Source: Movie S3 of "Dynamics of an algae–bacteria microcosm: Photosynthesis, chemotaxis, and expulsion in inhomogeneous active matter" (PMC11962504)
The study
The authors mix Bacillus subtilis, a swimming bacterium that needs oxygen and is chemotactic to it, with a flagella-less, nonmotile Chlamydomonas reinhardtii mutant (CC477, bld1-1) that makes oxygen when lit. The mixture, initially uniform, is sealed in a chamber 300 µm deep. A shaft of visible light (roughly octagonal, mean radius 220 µm) illuminates the centre, and the authors follow both organisms.

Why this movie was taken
It follows the algae within the illuminated region, for cell tracking, at the lower bacterial concentration (about 1 × 10^8 per cm3; algae about 5 × 10^6 per cm3). It is a segmented video, apparently from brightfield imaging at ×20: white objects are algae, many of which exist as pairs; black is background. Bacteria are not shown. Single panel. The printed clock runs from 0.00 to 39.61 min over 234 frames, about 10 s apart; zero is probably the start of illumination, but this is not stated. Scale bar 0.1 mm.

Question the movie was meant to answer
Do the number and positions of algae in the illuminated region change over time, and does any movement have a preferred direction?

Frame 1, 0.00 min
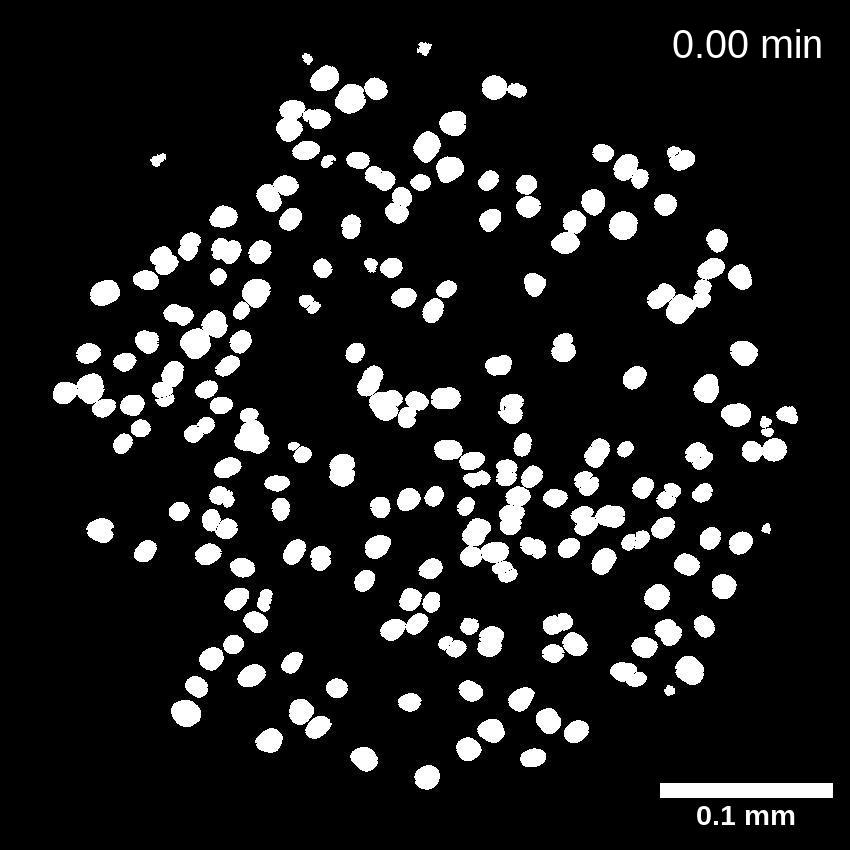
The algae here are passive oxygen sources. Each *Chlamydomonas* cell has a chloroplast that releases O2 by photosynthesis when lit, but the bld1-1 mutant assembles no flagella, so it can neither swim nor phototax. The unseen partner, *B. subtilis*, respires that oxygen and biases its run-and-tumble swimming up oxygen gradients. In a sealed chamber where both species respire, the light shaft should become a local oxygen source surrounded by depleted fluid, probably drawing bacteria in. The experiment asks whether the algae then stay put or are displaced. Any directed drift would have to come from outside the cells, through bacterial collisions, bacterially stirred flow or other fluid motion.

At the start, the algae occupy the whole illuminated disc, with roughly two hundred objects. That fits the stated concentration through a 300 µm depth (about 230 cells), so the mixture still looks near its initial uniform state. It is patchy, with local crowds and sparse gaps, but shows no ring or central pile. Many cells sit as touching pairs, probably sisters that have not separated after division, since flagella-less mutants often hatch poorly, though overlap in projection could also join neighbours. A single frame cannot show motion, and the empty surroundings mark the limit of the lit, tracked region, not an absence of algae.

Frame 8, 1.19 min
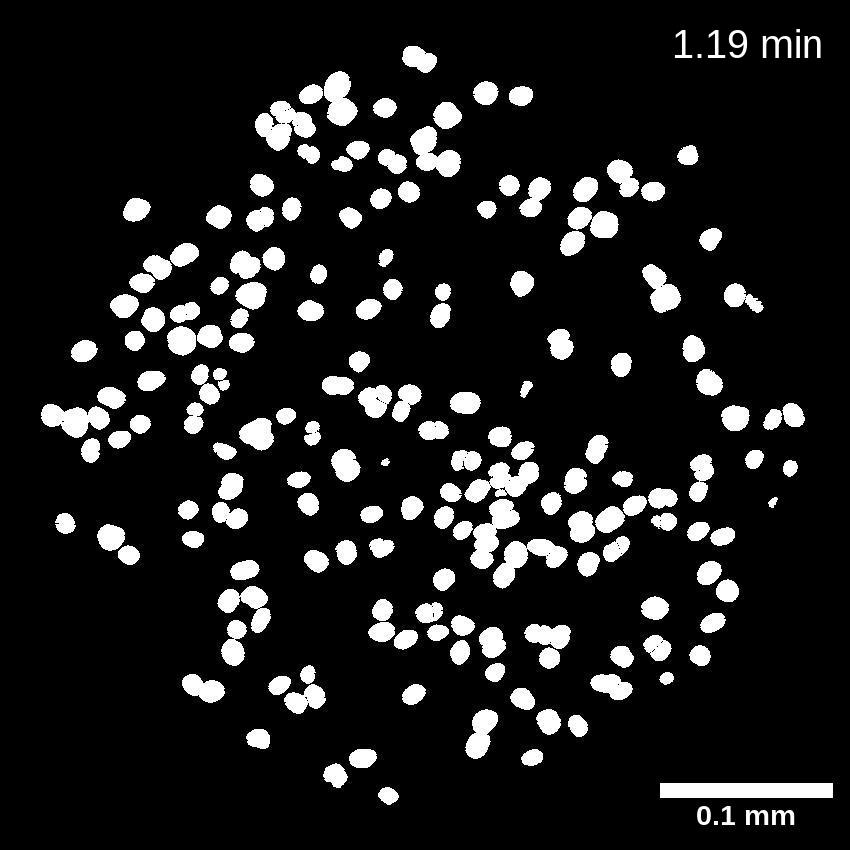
The algae are already being carried about, although they cannot swim, and they are moving as individuals rather than as a raft. One cell near the rim travels about 30 µm inward, barely shifting at first and then moving steadily, while its nearest neighbour hardly moves. Another slides about 25 µm along the rim and outward, past a cell that stays put. Elsewhere, four separate cells come together into a loose group.

Thermal motion should move a ~10 µm cell only a few micrometres in this time, so something else is pushing. Collisions with swimming *B. subtilis* and the local flows they stir would explain such uneven motion. A uniform loading flow would not, although flow differing with depth could contribute.

I see no common direction yet. The count remains near two hundred, the early crowds and gaps largely persist, and a few cells enter at the rim. So far the bacteria would be scattering algae, not clearly expelling them from the light.

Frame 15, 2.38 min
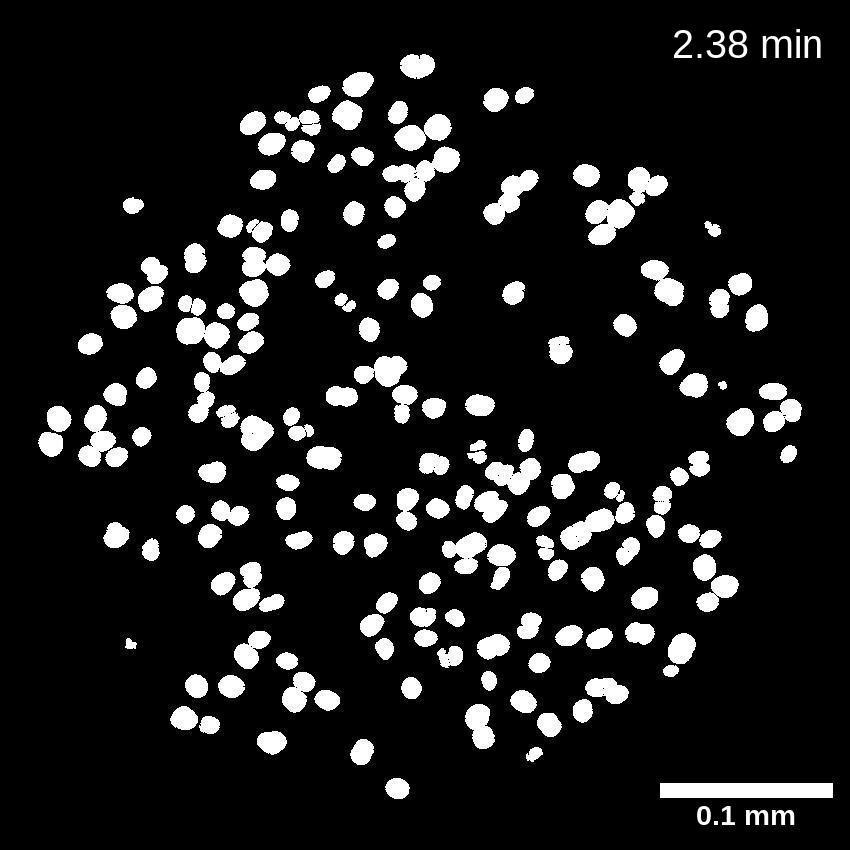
The algae are still being stirred locally, and they now turn as well as drift. Just left of the disc's centre, a touching pair rotates through roughly a right angle, progressively in one sense, while sliding about 12 µm. Thermal motion should turn an object this large only about 20° in that time, so it probably feels a torque from bacterial hits or shear in the surrounding fluid. The two cells stay together as they turn, which favours a real attachment over chance overlap.

Transport remains patchy: one cell climbs about 23 µm, mostly around the disc rather than outward, while the pair nearest it barely moves. The dense crowd just off centre loosens slightly, whereas the group of four tightens into a chain, though cells at different depths could merely appear to touch.

Cells cross the rim both ways, including new arrivals from the dark. The count stays near two hundred, so this looks like exchange rather than expulsion.

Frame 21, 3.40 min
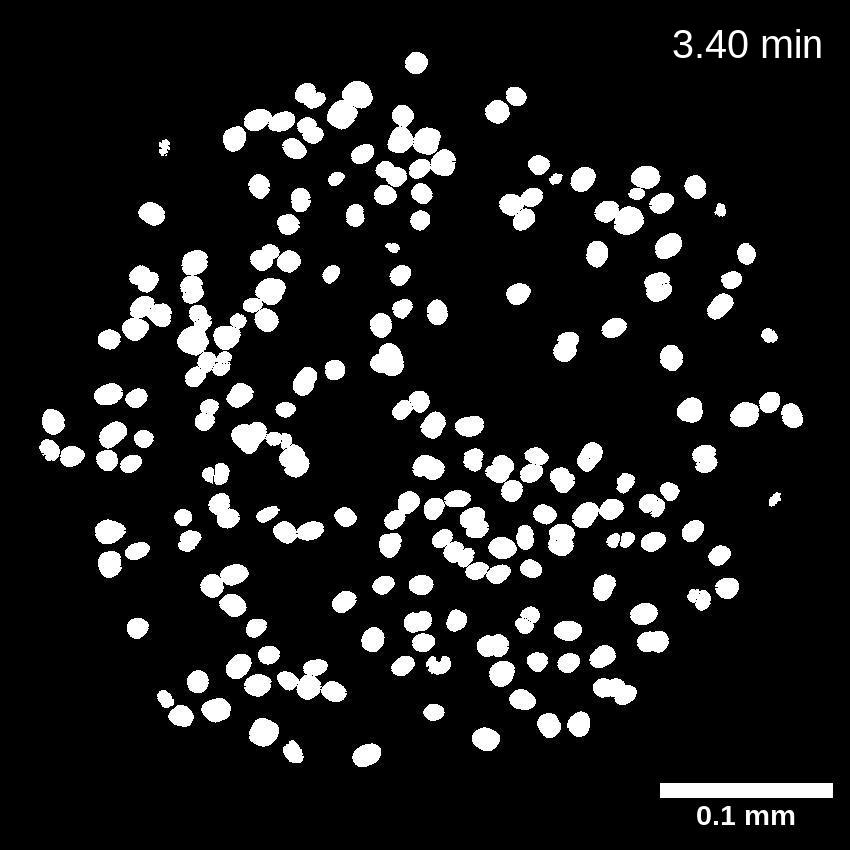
The stirring now looks locally coordinated: neighbouring algae are carried the same way and a gap opens left of the disc's centre. Two touching pairs and a single cell beside it slide about 15–25 µm away from the centre, one pair moving mostly in the first half minute and the other more steadily. A three-cell clump right next to them shifts only about 6 µm. The algae cannot propel themselves, so a shared push probably comes from a fluid eddy or a burst of bacterial activity tens of micrometres wide, with the clump perhaps lying at another depth.

The chain of four seen earlier loosens, one member separating by nearly 20 µm, so it was a chance grouping rather than a firmly attached colony.

This outward slide is local, not yet a disc-wide trend. The dense crowd below and right of centre persists, the count stays near two hundred, and cells still come and go at the rim.

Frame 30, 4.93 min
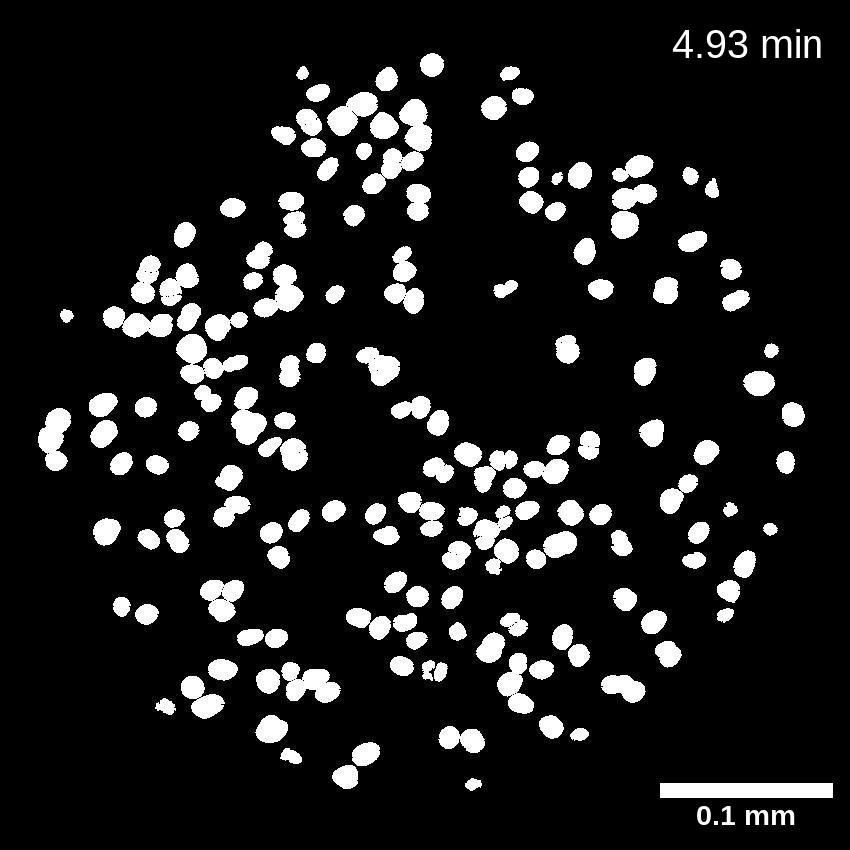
The algae are still being stirred in patches, and neighbouring cells can respond quite differently. Near the right-hand rim, one cell drifts about 20 µm toward the centre while the pair closest to it hardly moves. Above them, another travels about 23 µm, mostly around the disc. Beside the gap left of centre, a pair and a single cell slide outward together by about 10–15 µm, so that local flow may persist, but the disc as a whole still shows no shared direction.

The stirring also tests which contacts hold. Below the gap, a touching pair comes apart gradually, from about 14 to 24 µm between centres, so it was probably chance contact or overlap. Nearby, a trio turns roughly 25° with its members still together, which suggests attachment or a common local flow. Another cell drifts nearly 20 µm to join a clump above centre.

The lower-right crowd persists but thins at its outer edge. With roughly two hundred cells remaining, net expulsion is not yet evident.

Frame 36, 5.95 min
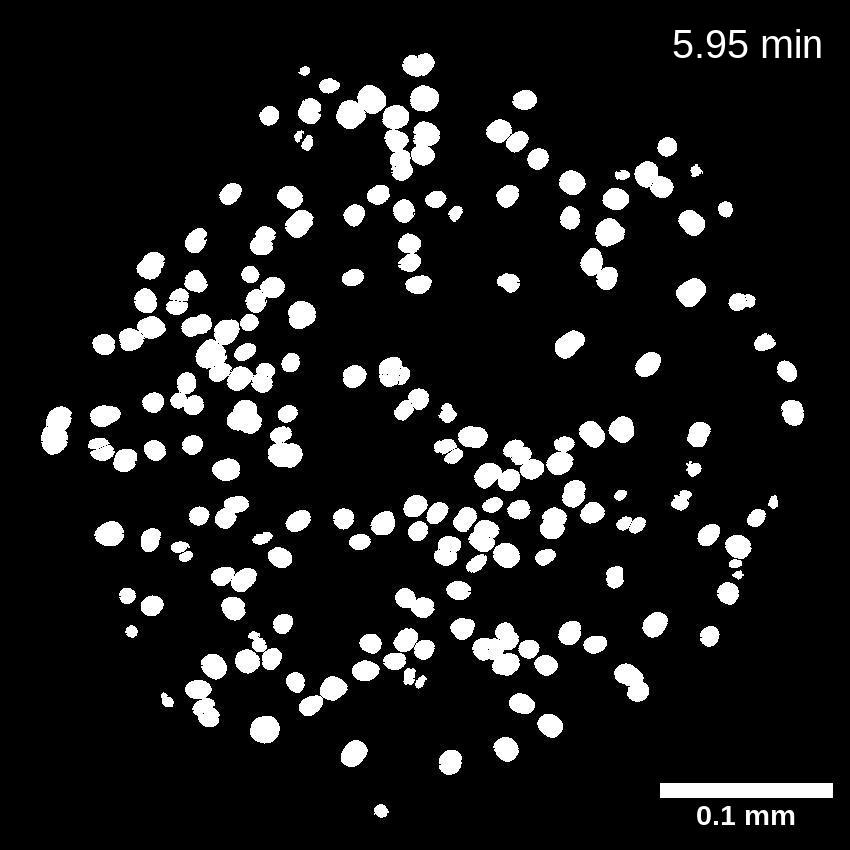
The passive algae are still being pushed in opposite directions by a stirred fluid, with no sign of a collective exodus. On the right side of the disc, one cell slides about 17 µm inward to the edge of the lower-right crowd, while another above it moves about 15 µm outward. Two objects near them scarcely change position, so neither a uniform flow nor steady outward pressure fits this region.

The pushes also vary in time. Near the lower rim, two touching cells part abruptly: their centres go from about 13 to 23 µm apart in the first ten seconds, then more slowly to 33 µm. That start is too quick for thermal motion, and suggests a brief local flow or bacterial burst acting on cells only in chance contact. Two cells nearby stay almost fixed, perhaps at another depth or stuck to a wall.

Just inside them, several cells draw together into a tighter clump. Stirring therefore makes groups as well as breaking them, and about two hundred algae remain.

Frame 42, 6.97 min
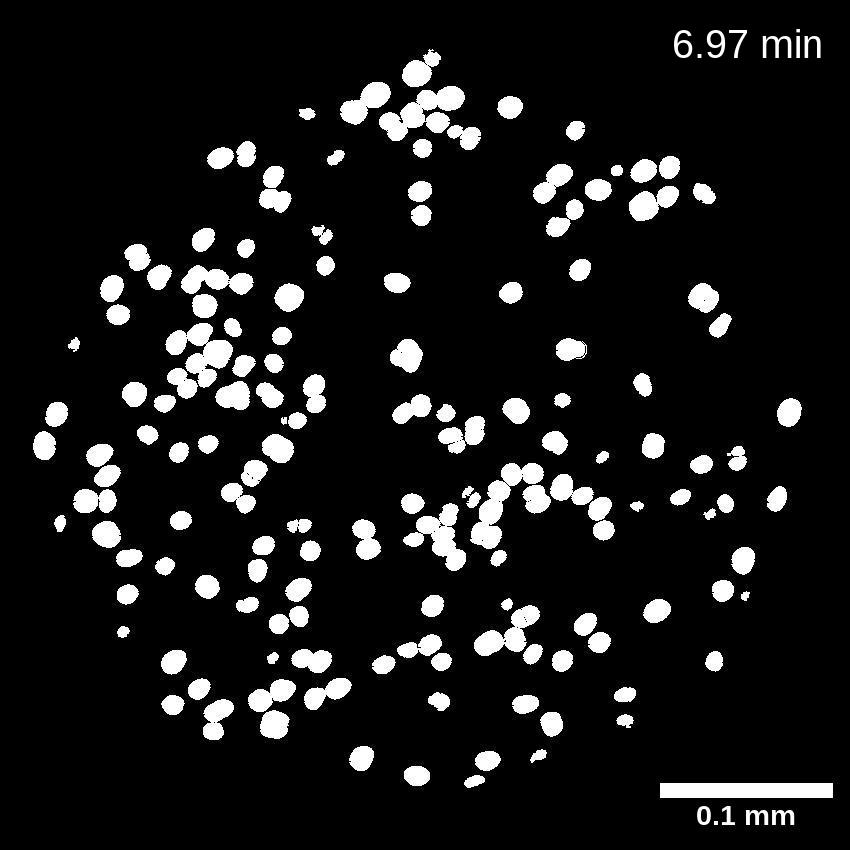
The algae drift at their usual pace for most of this interval, then appear to rearrange all at once in the last ten seconds. Until then the crowds are easy to follow, and one cell crosses the gap left of centre steadily, about 25 µm outward, to reach the left-hand crowd. In the final step the mean squared displacement is about eight times that of an ordinary step, roughly what a minute or more of normal stirring would produce. A pause in the recording that the printed clock does not show is therefore the simplest reading, although a burst of bacterial activity cannot be excluded from this step alone.

The sample itself has not slipped, because a few cells stay in place and the others move in mixed directions. Across this step the row of cells bridging to the lower-right crowd breaks up, and that crowd bends into an arc above a new gap.

The first loss is now detectable. I count about 185 objects, down from about 200 two minutes ago, and their combined area falls in step. Before the final step the algae also drift slightly outward on average, by between 1 and 2 µm per minute, small beside their individual wandering.

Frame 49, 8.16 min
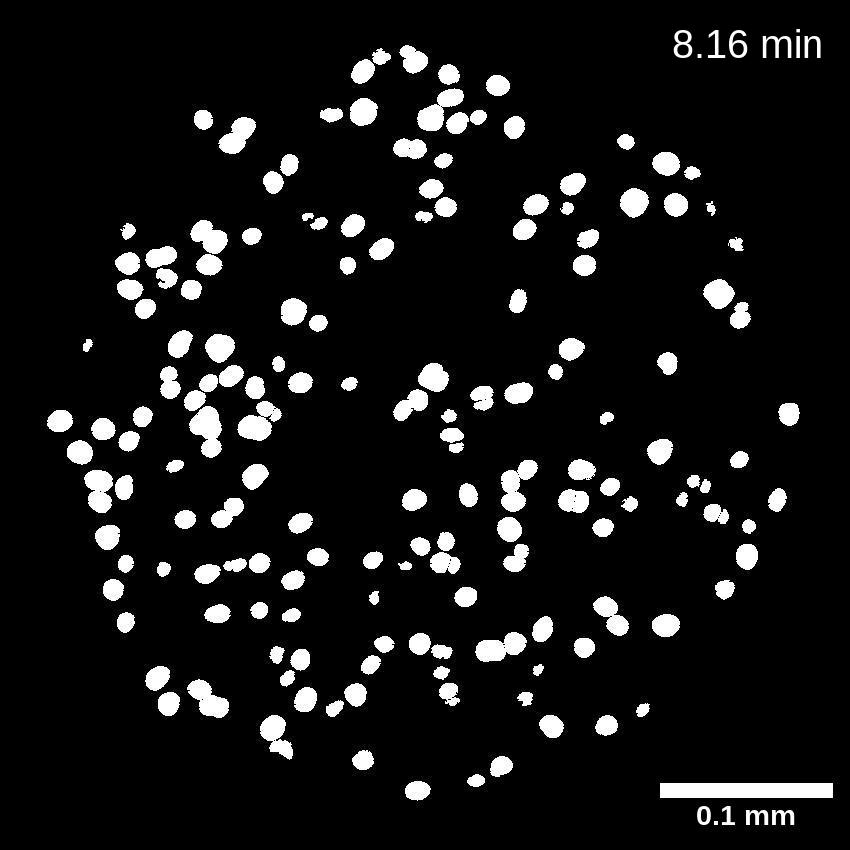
The algae now move outward on average, not just here and there. Averaged over all cells, the drift is about 3 µm per minute away from the centre, and among cells followed throughout about 34 move outward by more than 10 µm against five inward. Below centre, one cell hardly moves for half a minute, then slides about 23 µm toward the lower rim. A neighbour closer in follows by about 20 µm, while a pair beside their path shifts only about 5 µm. The clump just above centre does the opposite, moving about 20 µm inward beside two cells that stay put.

The stirring is also becoming stronger: typical wandering over a minute rises from about 9 to about 12 µm, several times the thermal expectation. More or livelier bacteria in the light would explain both changes, since tracer diffusion grows with bacterial density in other suspensions [PMC11509676], but the bacteria are not shown here.

Crowds are dispersing: the left one splits in two, and the lower-right arc breaks into a column and scattered cells. I count about 175-180 objects, down from about 185, and their combined area falls by about a seventh. Some shrink to small fragments, so cells changing depth probably contribute to that fall.

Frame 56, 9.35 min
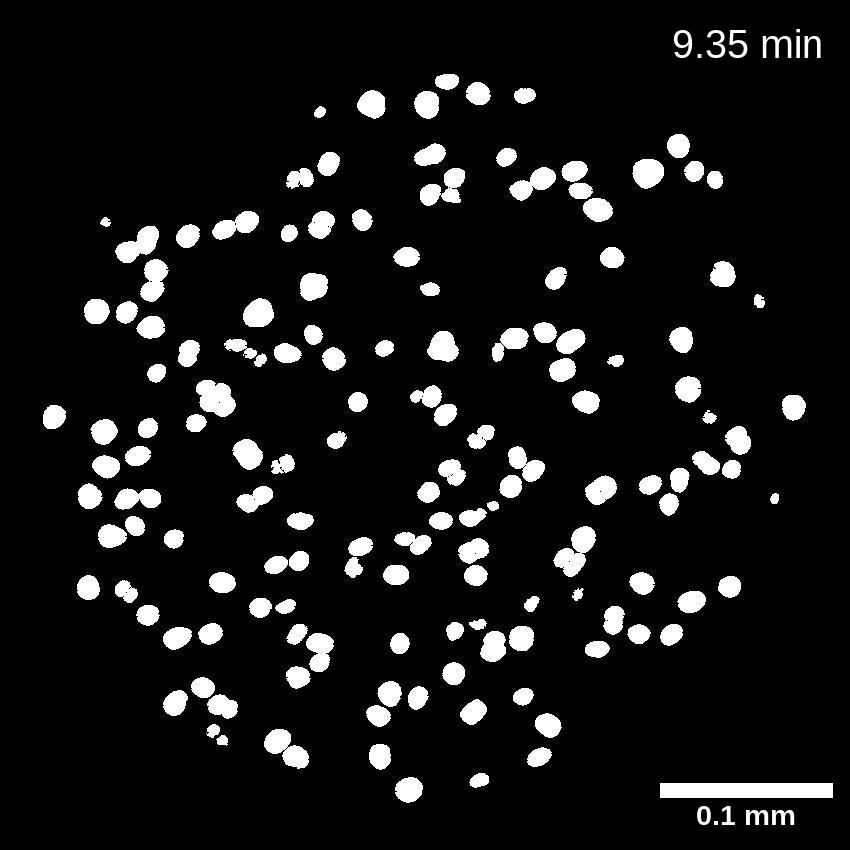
The algae keep drifting outward at about 3 µm per minute on average, and a slow common circulation joins it: as viewed here they also creep anticlockwise around the disc, by about 4 µm per minute. Both are weak beside the individual wandering. Below and right of centre, the column of cells splits: a large lower member slides about 40 µm toward the right-hand rim in uneven steps, with a smaller companion, while three upper members stay together almost in place. Single cells elsewhere still move inward by 30 µm or so. Bacterial pushing or local flow is likelier than thermal motion for all of these.

In the last ten seconds most of the loose cells shift at once, as they did near 7 minutes, by a median of about 9 µm and mostly upward and rightward. A second unrecorded pause is the likeliest reason. Three cells that hold their places shift only a few micrometres, so the sample has not slipped, and a net sideways flow during the pause would account for the shared direction.

The left crowd thins further. I count about 160 objects, clearly fewer than at the start, so the light is losing algae from view, by sideways exit, change of depth or both.

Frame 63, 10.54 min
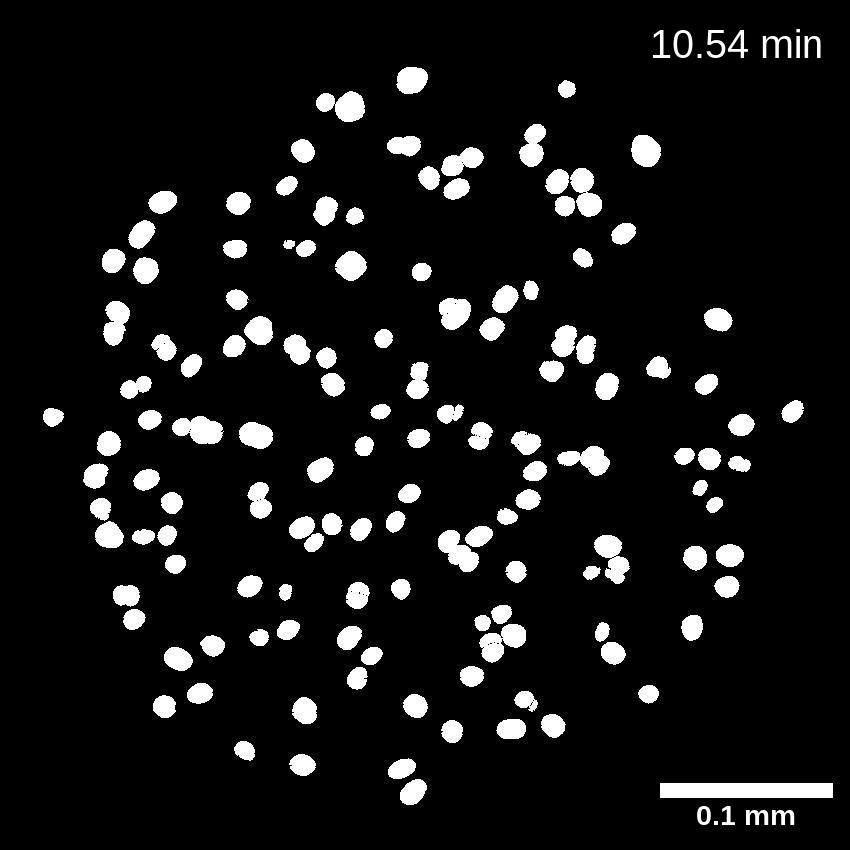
The outward drift of the algae is now near its strongest, about 3.5 µm per minute on average, with a similar anticlockwise creep around the disc. Among cells followed throughout, 32 move outward by more than 10 µm and 12 inward, so outward motion is the majority behaviour, though far from universal. Stirring is stronger too: cells typically wander about 15 µm in a minute, against about 9 µm at the start.

That stirring includes shear-like turning. Left of centre, a touching pair rotates about 115° in one sense while its midpoint moves under 5 µm, far beyond the roughly 20° expected thermally. Beside it, a cell slides about 22 µm inward into the gap. Translation of one and rotation of the other would fit a small eddy or uneven bacterial hits, though the two may lie at different depths. Above and left of centre, a large cell waits half a minute, then travels about 25 µm almost entirely around the disc.

I count just under 150 objects, down from about 160. Many of those lost are small, irregular outlines, probably cells near the detection limit, and the combined area hardly changes. Vertical movement or segmentation therefore contributes to this particular drop, even though some cells are clearly being carried outward.

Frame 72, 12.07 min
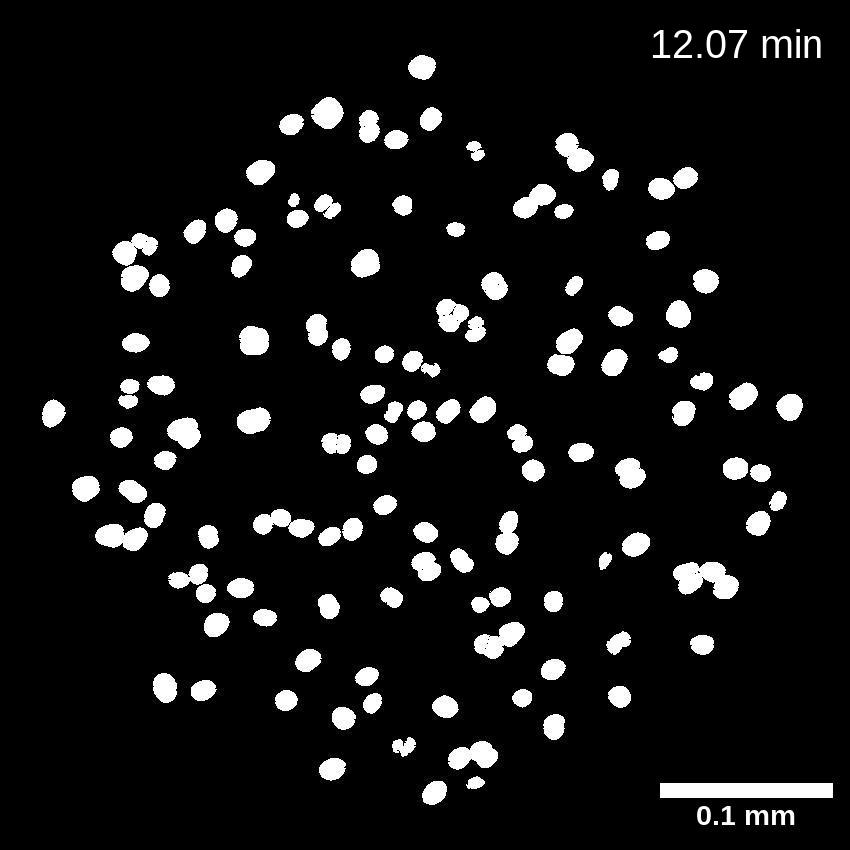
The algae are passively stirred about as hard as at any time so far, and they keep drifting outward by about 3 µm per minute on average. Their wandering reaches roughly 15-16 µm in a minute, which corresponds to an effective diffusion of about 1 µm² per second, around thirty times the thermal value for a cell this size. At the lower right, a touching pair appears to travel about 40 µm toward the rim and joins a four-cell clump, while a companion that began beside it moves only about 15 µm. Such unequal transport again points to local bacterial pushing or small-scale flow.

I count about 140 objects, against just under 150 before and about 200 early on. Some loss may be vertical: beside a large cell left of centre, a smaller companion shrinks over about forty seconds and disappears, as if leaving focus or slipping behind its neighbour.

Left of centre, another pair turns roughly 70–85°, mostly in the first half minute, then drops about 11 µm in the last ten seconds beside a trio that barely shifts, making a chain of five. The inner 100 µm keeps nearly all its cells while the outer disc thins, as expected if cells near the rim need travel least to leave.

